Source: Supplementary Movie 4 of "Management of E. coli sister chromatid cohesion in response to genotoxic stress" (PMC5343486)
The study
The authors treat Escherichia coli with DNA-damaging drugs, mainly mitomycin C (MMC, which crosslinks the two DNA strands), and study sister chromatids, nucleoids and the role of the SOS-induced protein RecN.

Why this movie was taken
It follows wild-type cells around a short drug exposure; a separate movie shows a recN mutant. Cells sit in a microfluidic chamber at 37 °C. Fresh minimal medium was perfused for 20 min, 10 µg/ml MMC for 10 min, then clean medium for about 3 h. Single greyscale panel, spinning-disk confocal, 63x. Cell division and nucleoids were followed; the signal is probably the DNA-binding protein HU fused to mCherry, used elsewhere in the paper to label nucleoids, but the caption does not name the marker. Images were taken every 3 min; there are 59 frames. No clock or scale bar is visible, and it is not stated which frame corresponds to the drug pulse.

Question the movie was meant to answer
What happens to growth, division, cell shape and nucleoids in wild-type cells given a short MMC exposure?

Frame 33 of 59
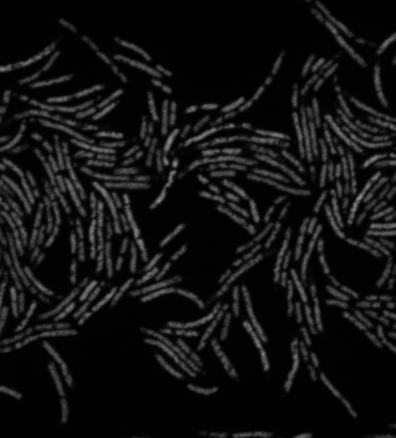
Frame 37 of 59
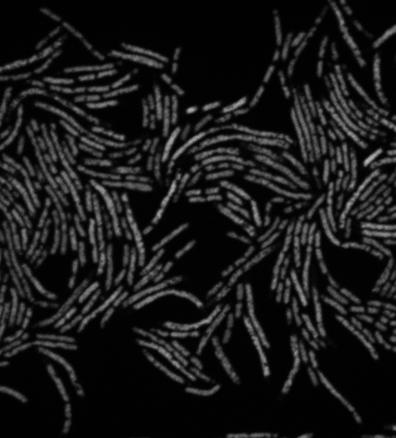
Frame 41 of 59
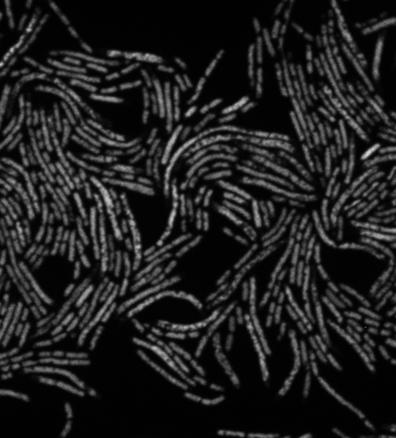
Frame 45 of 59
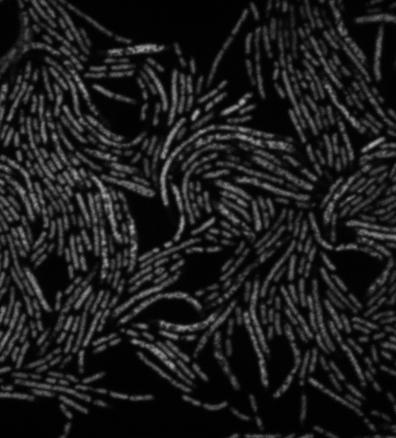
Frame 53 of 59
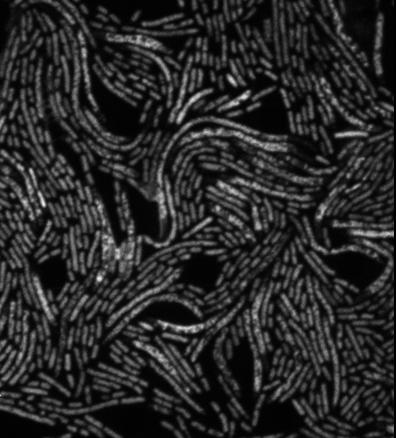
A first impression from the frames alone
A granular filament vanishes and leaves smooth haze, well before the late crowding events. In frames 39-41 a long, bright, dotted filament lies at the upper-left edge and steepens. By frame 42 it can no longer be followed as a granular filament. A smooth, structureless veil fills its place, is still visible in frames 44-45 and is nearly gone by frame 47. The notes discuss haze as lysis or piling only for frames 53-59, when packing stress is high. Here there is still open space nearby, so piling is a weaker explanation. The sequence of bright granular DNA, loss of the outline, then fading haze is what delayed lysis of an unrecovered filament would give, with HU-bound DNA spilling and washing away. The filament may instead have tilted out of focus or left the field at the edge.

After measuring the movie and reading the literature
One drug-damaged bacterial filament bursts, leaving lingering haze
Well after a short DNA-damaging treatment, one elongated E. coli cell most likely burst within a single 3-minute interval and left a faint smear that its growing neighbours pushed around; the paper already charts such cell lysis.

What cannot be tested comes first: there is no membrane, viability or DNA dye, no z-stack and no untreated microfluidic movie, so the cause of the event, the nature of the haze and its dependence on the drug are open.

One wild-type E. coli filament, 1 of 1 named, very probably lysed well after the mitomycin C pulse. It lies at the upper-left border as a bright, beaded cell until frame 41. At frame 42 it is gone and a smooth, fan-shaped veil lies along its line, against a neighbour that stays sharp. Smooth mid-brightness pixels in that corner go from 0 to 219 in this single step while the rest of the field is unchanged. The mean falls from 53 to 21 and texture halves. Exposure, saturation and drift do not explain it. The same detector fires at 4 of 4 open-space events in the recN movie, where a rod visibly turns into a cloud.

Some measurements count against this reading. Cells in the corner move far between frames 40 and 41, and a few small ones leave the crop at frame 42, so the filament could have left while another lysed cell supplied the veil. Tilt of that one cell is not strictly excluded. I give 80% to lysis of this filament.

The first reader's timing needs correcting. The haze is not gone by frame 47; it can be followed to about frame 49-50, squeezed by growing neighbours, although its smooth area fell sharply after its first frame. In the recN movie all four clouds I chose last to the end of the file, 13 to 26 frames. That is a count of visible clouds, not of all lysed cells. Whether they are chromosome with HU bound is inference.

Granular brightening as a warning of lysis is not supported, but also not refuted. The filament had been just as bright in most of frames 26-34, and recN cells had mixed brightness before lysis. No veil appeared by frame 47 at 11 bright wild-type sites, but a hazy patch later formed beside one of them and haze beside another.

The biology is already in the paper. Figure 5a marks lysis as a late end of filamenting branches, about nine marks in wild type and five in recN. Figures 3 and 4 and the supplement text add nothing on it. Outside the paper, the nearest is mitomycin-induced filamentation and later lysis in an E. coli lon mutant, with both SulA-dependent and SulA-independent routes proposed. What remains is a small description of a lingering residue. An extracellular DNA dye with z-stacks would settle it.

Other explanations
1. Filament left the crop and another lysed cell supplied the veil, about 12%. For: fast movement, other cells also left. Against: the veil follows this filament's line beside the same neighbour.
2. Defocus or tilt of this one cell, about 5%. For: confocal defocus would also lose signal. Against: a 2-D blur that lowers the peak to haze level (sigma 4, peak 60) gives broad symmetrical shoulders, not a flat-topped fan; the neighbour stays sharp; no return by frame 52. The blur is only a crude model of confocal defocus.
3. Second layer of cells, about 3%. Against: dark space on the veil's left (about 2 grey levels) and no granular content. The granular patches at frames 53-59 look more like piling.
4. Bleaching, scaling or splice, under 1%.
Cause of lysis (SulA-linked, SulA-independent, prophage/colicin, mechanical): cannot tell.

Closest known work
PMC5343486 (source; opened at passages, Fig. 5 viewed): same experiment; lysis is plotted as a fate. Left over: only the shape and persistence of the residue.
PMC8123628 (opened, long excerpt): nearest outside paper. E. coli lon mutant under continued 0.1 µg/ml MMC filaments and later lyses; sulA overexpression also lyses cells, while a lon sulA double mutant still releases protein under MMC, so a SulA-independent route exists. Same: MMC, filaments, later lysis. Differs: lon mutant, hours-long exposure, bulk turbidity/CFU/protein with microscopy, no single filament followed to a cloud in the part read.
PMC4834629 (opened at passages): Pseudomonas; MMC provokes recA- and endolysin-dependent explosive lysis with eDNA; rods round up first. No rounding was resolved here at 3-min sampling.
PMC10710452 (opened at passages): Burkholderia, MMC, prophage-dependent explosive lysis and eDNA, microfluidic streamers.
PMC4353708 (opened at passages): colicin E2 lysis gene in E. coli under MMC; different machinery.
PMC9638926 (opened at passages): broken E. coli chromosomes largely stay held in the nucleoid; bears on persistence only.
PMC8063757 (abstract only): HU glues bacteria to extracellular DNA.

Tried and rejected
- Granular brightening as a warning of lysis: not supported, but not refuted. Against it: pre-lysis peaks in 4 recN cells ranged from the 3rd to the 97th percentile (hand boxes, A and D may include neighbours), and outside the corner the haze detector stayed at 1.2-1.8 per 1000 through frames 42-47, with no smooth veil seen by eye at frames 44 and 47 in 11 of 11 windows centred on bright wild-type spots. For it: a hazy granular patch at frames 53-55 formed close to one bright filament (near x 106, y 197), and haze appears beside another (x 172, y 217). Windows were fixed and cells were not tracked, so my earlier wording 'bright filaments survived' was too strong.
- Washing away by frame 47: rejected.
- Intensity conservation as proof: not usable, because signal leaves the optical plane and masks are manual.
- Simple blur as defocus: does not reproduce the veil.
- WT versus recN lysis or haze frequency: not compared; one and four hand-picked events.

